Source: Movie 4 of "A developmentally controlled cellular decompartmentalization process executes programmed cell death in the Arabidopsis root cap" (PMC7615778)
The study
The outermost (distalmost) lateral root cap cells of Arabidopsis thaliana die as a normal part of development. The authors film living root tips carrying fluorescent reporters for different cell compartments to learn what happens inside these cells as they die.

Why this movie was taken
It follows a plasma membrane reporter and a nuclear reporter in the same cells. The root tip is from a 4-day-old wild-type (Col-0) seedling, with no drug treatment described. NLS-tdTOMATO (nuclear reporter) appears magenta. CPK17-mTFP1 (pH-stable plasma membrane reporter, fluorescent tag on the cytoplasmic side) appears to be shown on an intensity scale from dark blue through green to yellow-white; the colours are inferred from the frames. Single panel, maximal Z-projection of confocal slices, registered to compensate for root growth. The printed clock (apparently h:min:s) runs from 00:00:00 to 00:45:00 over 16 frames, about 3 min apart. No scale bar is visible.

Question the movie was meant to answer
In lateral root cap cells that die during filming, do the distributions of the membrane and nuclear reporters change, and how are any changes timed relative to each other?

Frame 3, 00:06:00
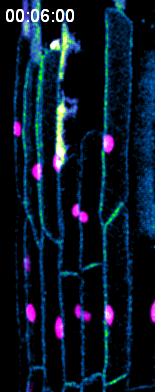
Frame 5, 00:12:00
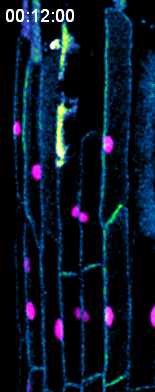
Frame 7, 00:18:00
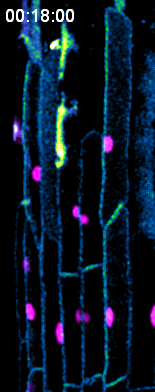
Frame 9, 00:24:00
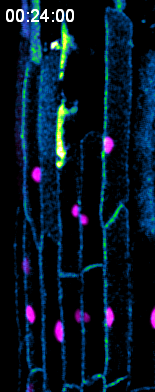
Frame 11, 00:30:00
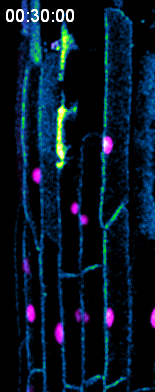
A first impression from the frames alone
Plasma membrane shedding and nuclear leakage start in the same interval, about one frame before the cell fills. In each dying cell the first frame with CPK17 off the plasma membrane also shows NLS-tdTOMATO in the thin peripheral cytoplasm while the lumen is still dark. The nucleus vanishes and the cell fills one frame later. A peripheral membrane protein and a nuclear protein losing their places together suggests one upstream trigger, such as a calcium, pH, ATP or membrane-charge change. It argues against vacuole rupture as the cause of both. The trigger is inferred. The NLS signal in the periphery is weak and shares pixels with bright CPK17.

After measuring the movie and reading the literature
Membrane tag and nuclear protein escape together
In 3 of 3 root cap cells that died on film, a membrane reporter came loose and the nucleus lost its shape or began to leak in the same 3-minute frame, just before the cell filled; the paper already reports this in 26 cells, and the cause was not tested.

The cause of this event was not tested: sampling is every 3 minutes and no calcium, pH or tonoplast reporter is in the cell. What is seen is timing.

As outer root cap cells die, CPK17-mTFP1 leaves the inner face of the plasma membrane and NLS-tdTOMATO leaves the nucleus. In 3 of 3 dying cells (frames 4, 7, 12) the even CPK17 outline breaks into clumps and the nucleus deforms or is filled by CPK17 while the lumen is still dark. One frame later the nucleus is gone and the cell is filling.

The weak point was faint red sharing pixels with bright CPK17. The CPK17 scale holds no red until nearly saturated, so the red can be separated. At green 150-200, the wide cell goes from 0.0 to 13.0 in its event frame and the cell beside the remains from 0.0 to 12.7. Clean living walls in the same frames stay at 0.00-0.17; two control boxes were contaminated by a nucleus or by dead cell C2. The flank cell has too few bright pixels, so peripheral red is measured in 2 of 3 cells and rests on a smeared nucleus in the third. A CPK17-only plant is missing.

Filling is not needed for nuclear leakage. In a wild-type Movie 2 cell, nuclear protein stays around a dark lumen for about 27-30 minutes, and the paper plots lags of 0 to 39 minutes. The one-frame lag here is not a rule.

The single trigger is only partly supported. In other plants a calcium rise usually comes 3 minutes before nuclear leakage (19 of 26 cells), which fits but does not prove it. A fast chain, such as proteases freeing cytoplasmic tags, fits as well: cytoplasmic-side tags on other membrane markers are also freed, and an outside-facing one is not. The paper finds the steps uncoupled in smb-3. My own measurement of one smb-3 cell is less clear: wall signal falls and red enters the lumen in the same frame, with slow nuclear fading.

The finding is not new. The legend, the text (26 cells) and Figure 2C report it, the supplement legend extends it (images not viewable), and the Discussion covers the vacuole and ion triggers. A commentary repeats it. It is real, and it is what the movie was published to show.

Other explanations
1. Bleed-through of CPK17 into red. For: in C1 and C3 red rises with CPK17 brightness in the event frame, and no CPK17-only plant is available. Against: clean living walls of matched green have red 0.00-0.17; line-sequential detection with separate bands (480-530 and 580-650 nm); the nuclei deform or vanish independently of the faint red. About 3% as the whole explanation.
2. Vacuole rupture causes both. For: filling is seen one frame later in 3 of 3 cells, and C1 may begin to change late within its interval. Against: lumens still dark in 3 of 3; the paper's lag averages about 10 min and reaches about 40 min; Movie 2 about 27-30 min. About 3%.
3. A fast chain or two coincident processes, for example released proteases cutting off cytoplasmic tags. For: the cytoplasmic-side tags of SYP122, SCAMP5 and tonoplast VAMP711 are also freed, outside-facing GFP-GPI is not; the paper finds the two steps separate in smb-3. Against: no protease was imaged. About 50%; 3-min sampling cannot separate it from one direct trigger, and it may itself lie downstream of calcium or pH.
4. Loss of membrane charge. Against: it does not by itself explain release from markers predicted to span the membrane. About 5%.

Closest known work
PMC7615778 (opened, source paper): same result, same reporters, 26 cells. Left as new: nothing biological; only the separation of faint red from green in the exported movie.
PMC10980337 (opened): commentary giving the same order and noting that the membrane sheds proteins from its cytosolic side.
PMC11530775 (passages read): review; calcium and pH first, then organelles, vacuole later; tag shedding not mentioned in the passages returned.
PMC9242647 (not opened, abstract): hypoxia strips polybasic proteins from the Drosophila plasma membrane; related trigger idea, reversible, not cell death.
PMC3466136 (not opened): order of events in lace plant cell death.

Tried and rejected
Bleed-through: tested against living walls of matched brightness, not sufficient. First control box useless because nuclei overlap walls. A fixed one-frame lag to filling: true in 3 of 3 here, rejected as a rule (Movie 2). My earlier wording that the coupling is simply absent in Movie 8 was too strong: in the one cell measured, wall green halves (193 to 101) in the same frame that red enters the lumen (11 to 39), frame 3, while the nucleus fades over frames 3-6 (171, 142, 93, 30) and the wall stays visible. Onset there is not cleanly separate, and general dimming confounds the wall value; the uncoupling rests on the paper's Figure 3E (16 cells). Missing red in filled C3 is not evidence of protein loss: it is probably diluted below the display floor.

